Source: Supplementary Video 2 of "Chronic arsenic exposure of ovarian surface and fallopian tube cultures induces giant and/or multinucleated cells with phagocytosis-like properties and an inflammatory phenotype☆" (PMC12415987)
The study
The authors keep hTERT-immortalized cultures from the ovarian surface (OCE1) and fallopian tube (FNE1) of one donor in 1 µM sodium arsenite or vehicle for weeks, and follow their growth, survival and shape by live imaging.

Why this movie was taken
It shows OCE1 cells given vehicle only (no arsenic), as the control for a matching arsenic movie. Green is presumably GFP from the immortalization vector (pmig-GFP-hTERT); red is Cytotox Red, a dye that enters cells with compromised membranes. Single panel, Incucyte ZOOM, 10x, one image every 30 min. The printed clock runs from day 10, 3:00 to day 14, 22:30; the legend equates day 10 with 3.5 weeks and day 14 with week 4 of exposure. Cells were trypsinized and replated on day 13, so the field is not continuous across that point. Scale bar 300 µm; field 1.70 x 1.27 mm.

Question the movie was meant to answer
How do OCE1 cells without arsenic behave over this period in number, shape, dye uptake and contact with neighbours or debris?

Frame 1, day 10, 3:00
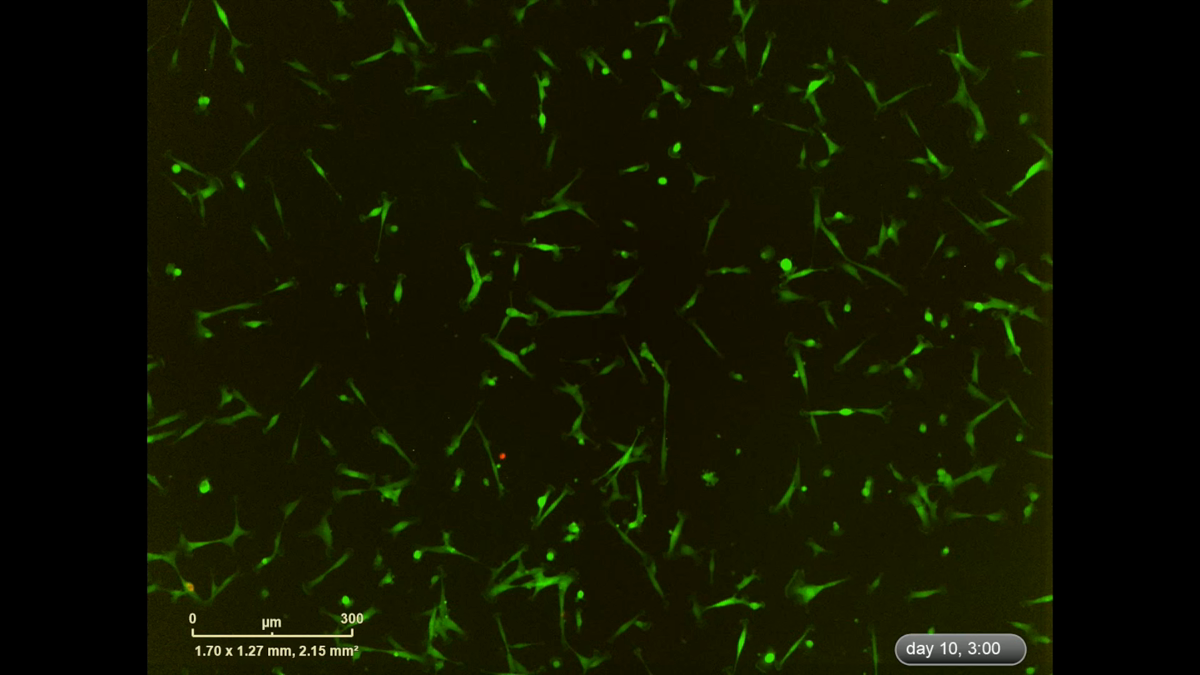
These are human ovarian surface cells, from the mesothelium-like layer that covers the ovary and can spread and divide to repair it after ovulation. In vivo they form a simple sheet; in culture, ovarian surface cells commonly take on a mobile, fibroblast-like shape when sparse. hTERT maintains their telomeres, so they can keep dividing for weeks. GFP, presumably from the same vector, fills the cytoplasm and outlines each cell, while Cytotox Red enters only where the plasma membrane has failed. With vehicle alone, the movie sets the baseline for growth, shape, death and contact against which arsenic will be judged.

The culture now is sparse and largely viable. Most cells are separate spindles with one or two long processes, many ending in a fan that is probably a lamellipodium, the actin-driven edge used for crawling. They point in many directions, and the few clusters leave most of the substrate open, so no epithelial sheet exists. Scattered round, bright cells keep their GFP and exclude the dye; they could be in mitosis, still spreading or detaching, which one frame cannot settle. Only about two bodies are clearly dye-positive: a small, compact one beside a spindle cell, probably a dead remnant, and another among cells near the field's edge.

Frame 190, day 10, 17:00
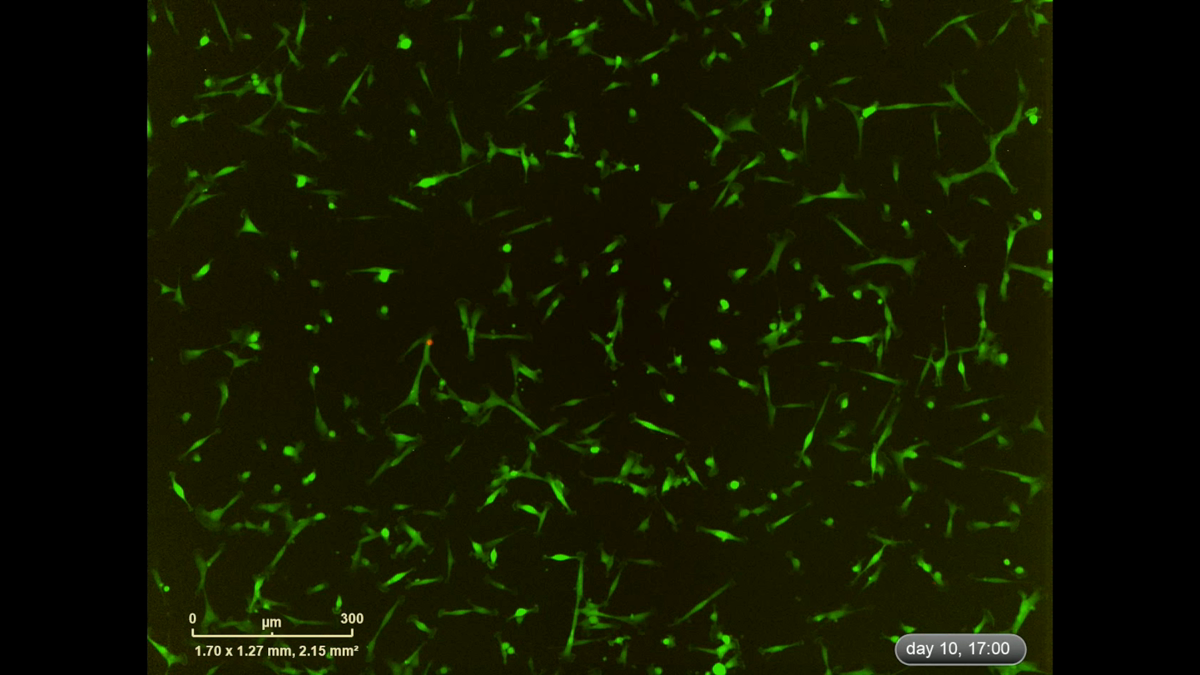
The control cells are crawling independently and dividing, not settling into a sheet. Over 14 hours almost every spindle has changed place or outline, and clusters form and break up within a few hours, so contacts are brief. That fits weak cell–cell adhesion and fast turnover of actin protrusions and substrate attachments. The number of separable cells rises by roughly a quarter, and the 30-minute images catch a division: a cell attached among spindles is round at 12:00, is replaced by two equal, touching round cells at 12:30, and these have flattened into spindles by 13:00.

Bright, rounded cells keep appearing in new places, while dye-positive bodies do not increase. This favours reversible rounding, some of it mitotic, over death.

The compact remnant noted earlier shifted roughly 210 µm between 5:00 and 6:00, lay apart from cells for several hours, then was contacted by cells from about 10:00 and now sits at the end of a branched one. Cells may be pulling it along, or even engulfing it, but the first jump could be drift or towing. The dye-positive body near the field's edge fades until about 13:00 and is no longer clear; it may have detached or lost signal.

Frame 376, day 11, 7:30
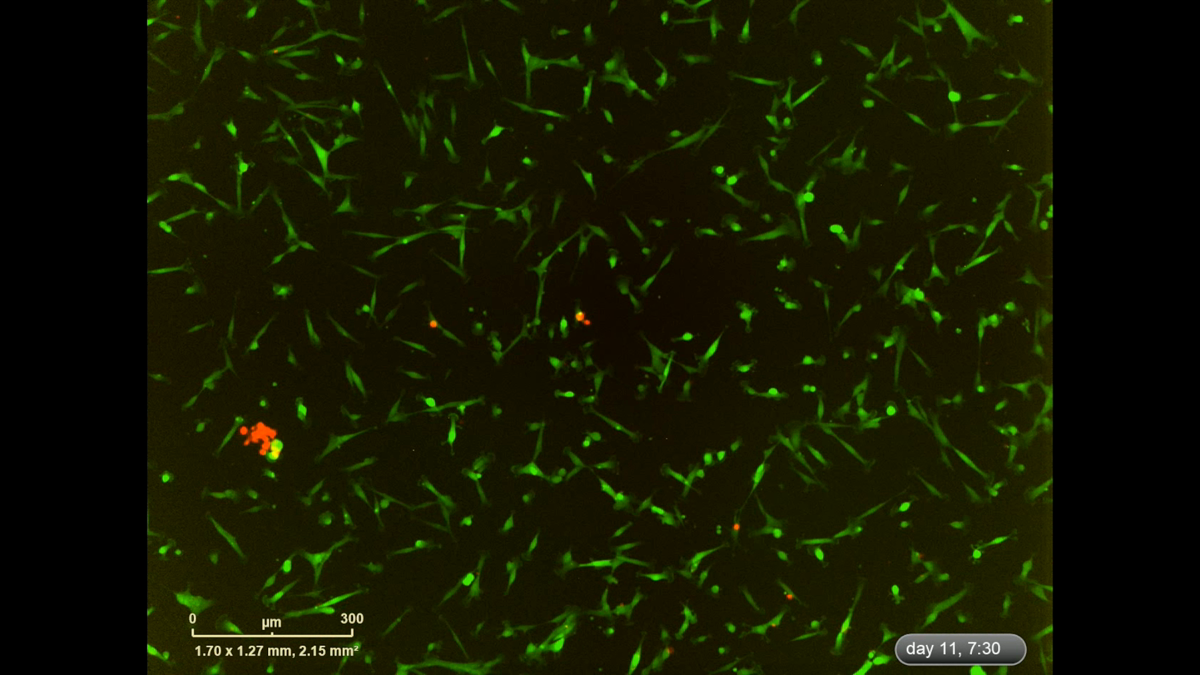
Living OCE1 cells are now handling dead material that has almost certainly come from elsewhere. A clump of roughly 20 Cytotox Red-positive bodies is absent at 17:30 and present whole at 18:30, where only scattered viable cells had been. Between those images one scheduled scan is missing and the whole field comes back shifted by tens of micrometres, and a dye-positive pair and several single bodies arrive at the same time. Local death could not do this across the field within an hour; a raft of detached dead cells stirred up while the plate was handled, perhaps at a medium change, is far likelier.

Over the next 13 hours the clump changed shape and shifted back and forth by tens of micrometres, with one move of about 115 µm between 2:30 and 4:30. GFP-bright cells touched it on different sides, and one rounded cell now overlaps some of its bodies. Cell traction could explain this, with drift contributing; engulfment is possible but unresolved at 10x. The clump's dye signal has already fallen by about a quarter while the pair near mid-field held steady.

Smaller dye-positive bodies also persist beside cells, including the earlier remnant, and one apparently travelled about half a millimetre, perhaps carried. Meanwhile the spindles keep crawling and exchanging contacts, without obvious widespread death around the clump, so more dye here need not mean more dying attached cells.

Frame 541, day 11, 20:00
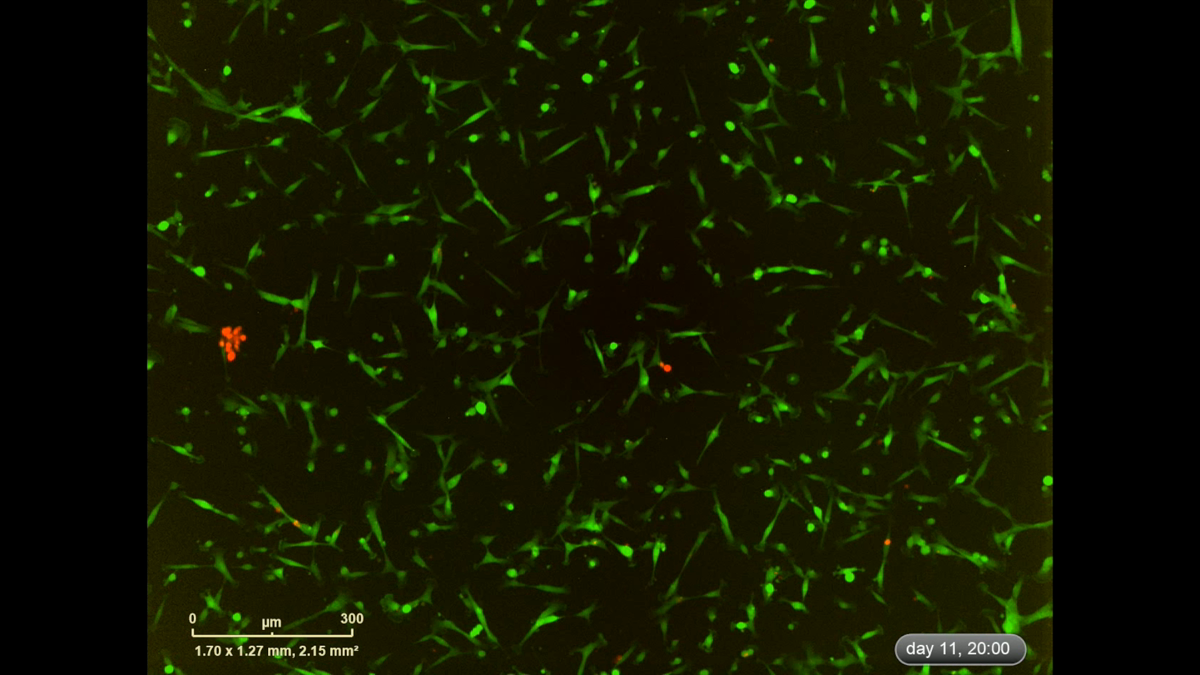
The OCE1 cells are pulling the dead clump apart and carrying a piece of it away. A GFP-bright cell that had been rounded against the clump spreads along its edge at 9:00, and by 10:00 a GFP-positive cell just beyond the clump has a small group of Cytotox Red-positive bodies on it. This group stays on or beside cells as it moves off, and by 20:00 two dye-positive specks lie along one spindle, more than 300 µm from the clump. Cargo leaving with a cell fits traction with firm attachment or uptake, which 10x cannot separate. The clump's dye signal falls by about a third over the interval, partly through this loss.

The clump itself shifts twice, ending nearly 200 µm away, with several still hours between. It tightened around late morning and loosened again. During its first shift the dye-positive pair near mid-field moved the opposite way, so one common fluid current or stage drift cannot explain both; this strengthens the case for local pulling by crawling cells, though local currents remain possible.

Elsewhere one bright remnant came to overlap a GFP-positive cell, and only faint specks remained there afterward. Engulfment and digestion would fit, but so would surface sticking, fragmentation or dye loss. Neighbouring cells still exclude Cytotox Red and migrate as spindles, so contact with dead material has not visibly triggered spreading death.

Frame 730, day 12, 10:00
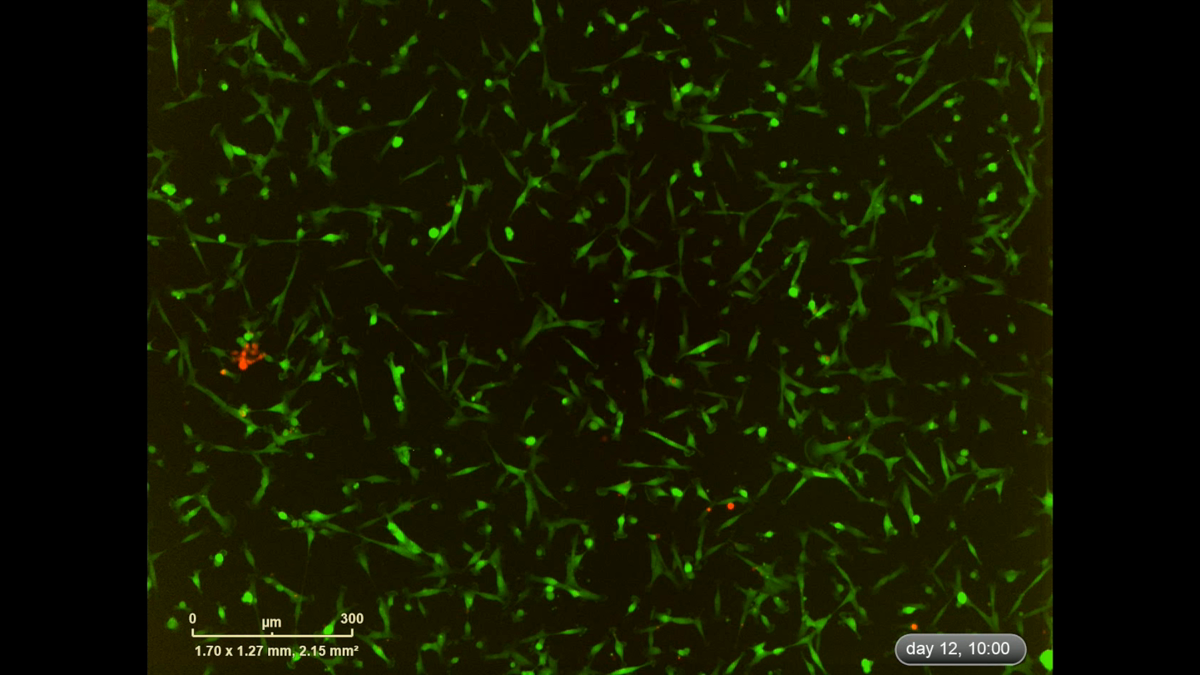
The OCE1 cells are engaging the dead clump more closely, and it keeps coming apart. It moved only tens of micrometres while GFP-bright cells gathered around it. Rounded cells overlapped its edge around 2:30 and again at 7:30. By 10:00 it is looser, its dye signal is down by roughly 40%, and one body lies apart with mixed GFP and Cytotox Red signal. Pulling or piecemeal engulfment would fit, as would dye loss, focus change or a dying neighbour.

The better evidence for uptake is smaller cargo. The dye-positive specks that left the clump earlier stay with GFP-positive cells, apparently mostly one, and crawl back about 200 µm toward it, growing fainter. The mid-field pair supplies a natural comparison. It separates around 21:30; its smaller body rides a single cell for about 120 µm and loses about half its signal by 4:30, whereas the larger one, only in passing contact with cells, keeps its signal. Cargo that travels and dims with a cell implies internalization or firm attachment, which 10x cannot separate. The brighter body drifts slowly, then jumps nearly 200 µm in the last 2.5 hours.

A transient group of rounded, dye-excluding cells dispersed without leaving dye-positive bodies, again favouring reversible rounding. Attached cells remain viable, motile spindles, with no sheet forming.

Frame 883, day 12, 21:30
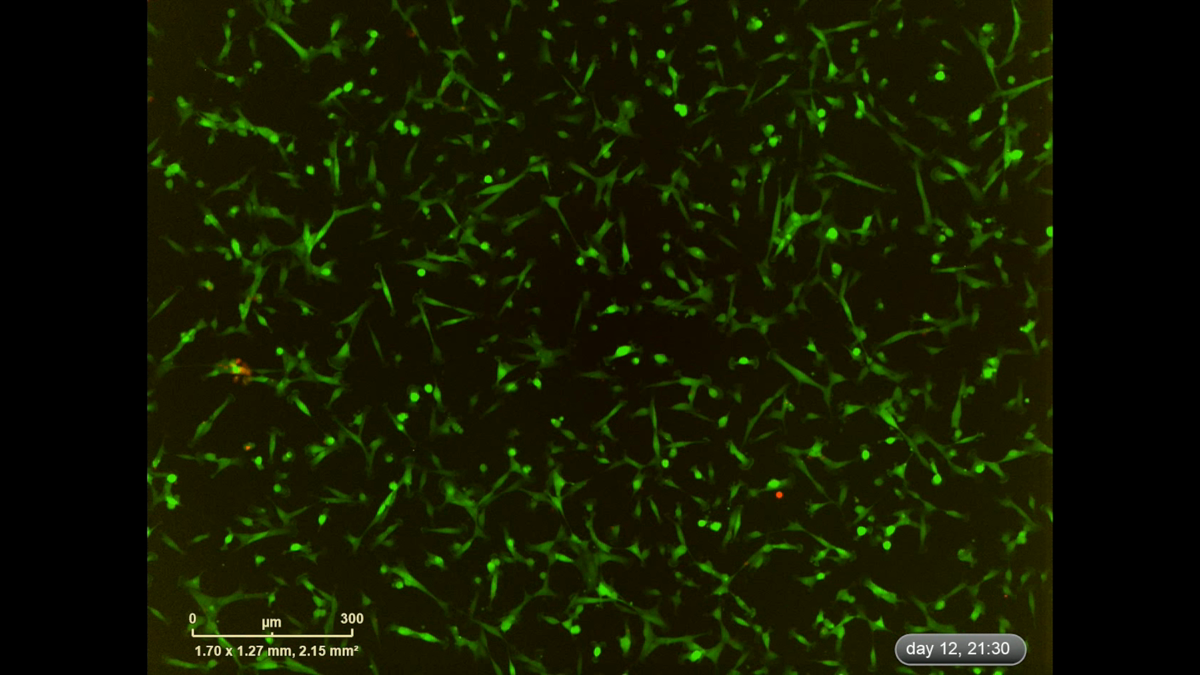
The OCE1 cells appear to be dismantling the dead clump. Over 11.5 hours its Cytotox Red signal falls by more than half, while GFP-bright cell material stays on it from late morning and overlaps its centre by 16:00. One dye-positive body separates, lingers about 60 µm away, then ends about 140 µm off with GFP signal on it. Faint dye-positive specks also now sit on cells around the clump, as expected if neighbours pull off pieces and carry them.

The isolated body farther across the field loses only about a tenth of its signal, so general dye fading is an unlikely cause. Piecemeal uptake and degradation fit best, and epithelial cells and fibroblasts are known to engulf dead cells (PMC5712531), but dispersal, surface sticking or masking by overlying cells could also reduce the signal.

The culture reaches its highest density around 18:00 to 20:30, with about twice the separable cells seen at the start of day 10, and attached cells remain motile spindles, still without a sheet. Rounded, dye-excluding cells are numerous, some in close pairs that may be recent daughters, and the lack of new dye-positive cells argues against much local death.

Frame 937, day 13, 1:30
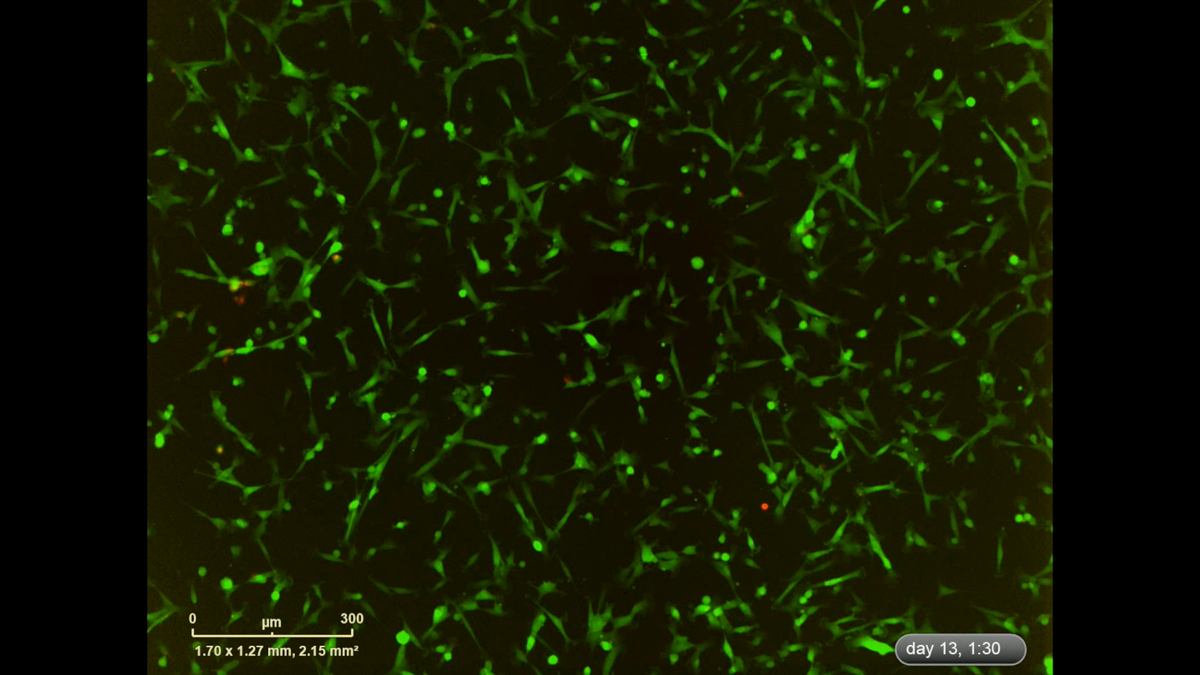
The OCE1 cells are apparently pulling the dead clump apart and carrying its pieces in different directions. Over four hours its remaining core moves about 150 µm, in uneven steps, while GFP-bright cells stay on it. By 1:30 separate Cytotox Red-positive pieces overlap a spindle below the core and a rounded cell beside it. Over the same period the isolated compact body moves only about 35 µm in a different direction, so a shared current is unlikely. Traction or engulfment by individual cells fits better, though surface sticking remains possible.

Contact alone does not ensure clearance: a GFP-positive cell abuts that isolated body around 23:30 and has left by 1:30, with the body still compact and bright.

Attached cells still crawl as dye-excluding spindles. One cluster nevertheless persists for the four hours and tightens around rounded cells, so some associations outlast the brief contacts described earlier. Faint dye-positive specks near mid-field are of unclear origin, and widespread local death is not evident.

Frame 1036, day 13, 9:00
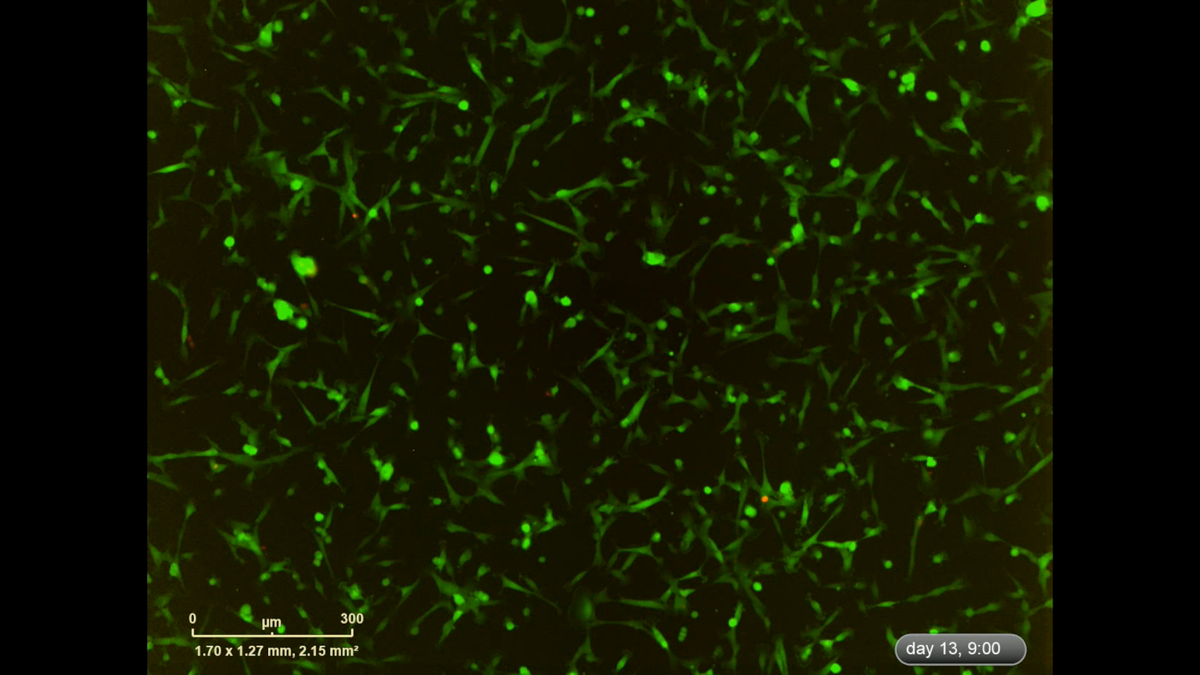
The OCE1 cells appear to be finishing off much of the dead clump while gathering tightly around what is left. By 4:00 the GFP-bright cells there have drawn up into two compact masses, each wider than a typical rounded cell. Both persist to 9:00, too long for ordinary mitotic rounding, so they are probably several adherent cells, or cells rounded around engulfed material. Cytotox Red-positive pieces sit on the upper mass through 6:30, then leave only a faint rim; a piece between the masses also dims and ends beside the lower one. Uptake and degradation fit, though masking and dye loss remain possible.

A separate bright speck travels about 90 µm away from the clump site and ends among spindles, consistent with carriage by cells. The isolated compact body moves about 60 µm and returns, ending on a GFP-positive cell and still bright, so contact has not yet cleared it.

The rise in cell number has stopped. Separable cells fall by about a tenth over the interval, from roughly 500 to 450, as cells bunch together, so overlap and slightly softer focus probably explain part of it, and loss by detachment could contribute. Most cells remain motile, dye-excluding spindles, with no new wave of death.

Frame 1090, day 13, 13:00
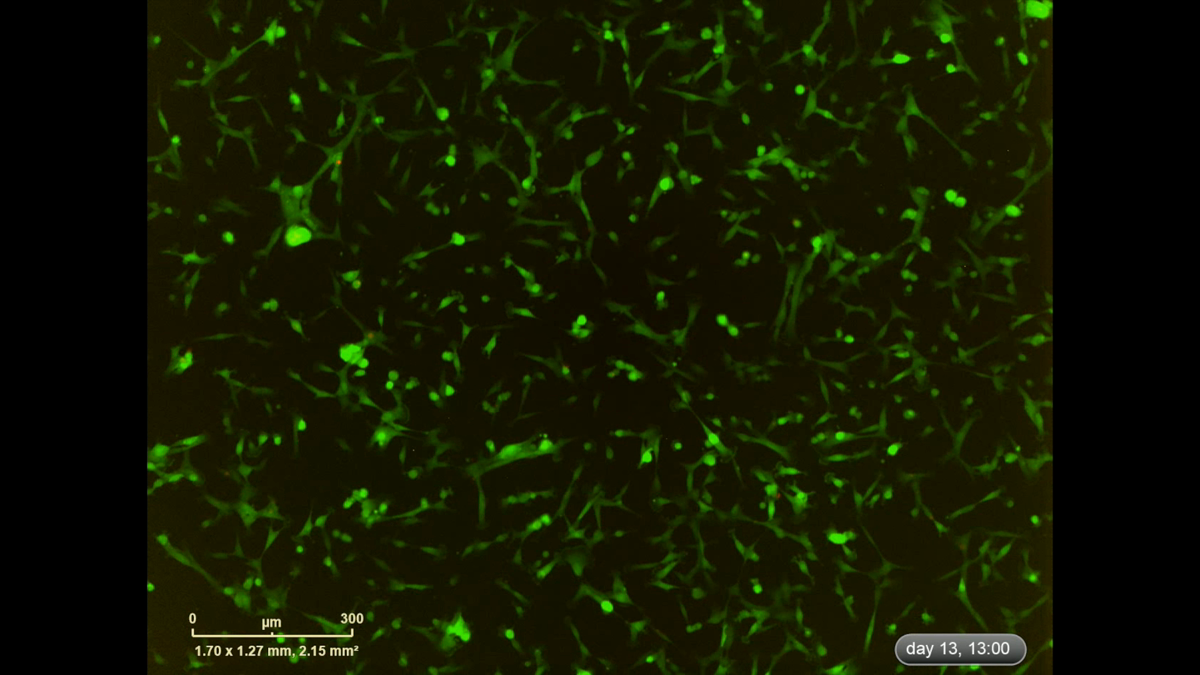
The OCE1 cells at the old clump site are moving apart as two units, each still tightly compacted. The masses go from roughly 90 to 240 µm apart, with the lower one covering about 95 µm between 10:00 and 11:00 and then slowing. They move in different directions, so pulling by neighbouring cells is likelier than a common current, although a brief dislodgement could explain the fast step.

A dim Cytotox Red-positive piece stays beside the lower mass throughout, implying firm attachment or uptake. The upper mass loses its dye-positive rim, rounds up, and by 13:00 adjoins broadly spread cells. Another speck stays on spindles and travels about 80 µm, as carried cargo would.

The isolated compact body, bright until now, loses most of its signal between 9:30 and 10:00 while it overlaps a GFP-positive cell. A faint remnant stays in place, touching that cell and then its neighbours through 13:00, so it neither floated off nor was simply lost from view. Within one image interval this is quicker than gradual digestion usually looks; rupture with loss of stained DNA, perhaps as the cell pulled at it or took it in, is a possible cause. These recognizable structures show that replating has not yet occurred.

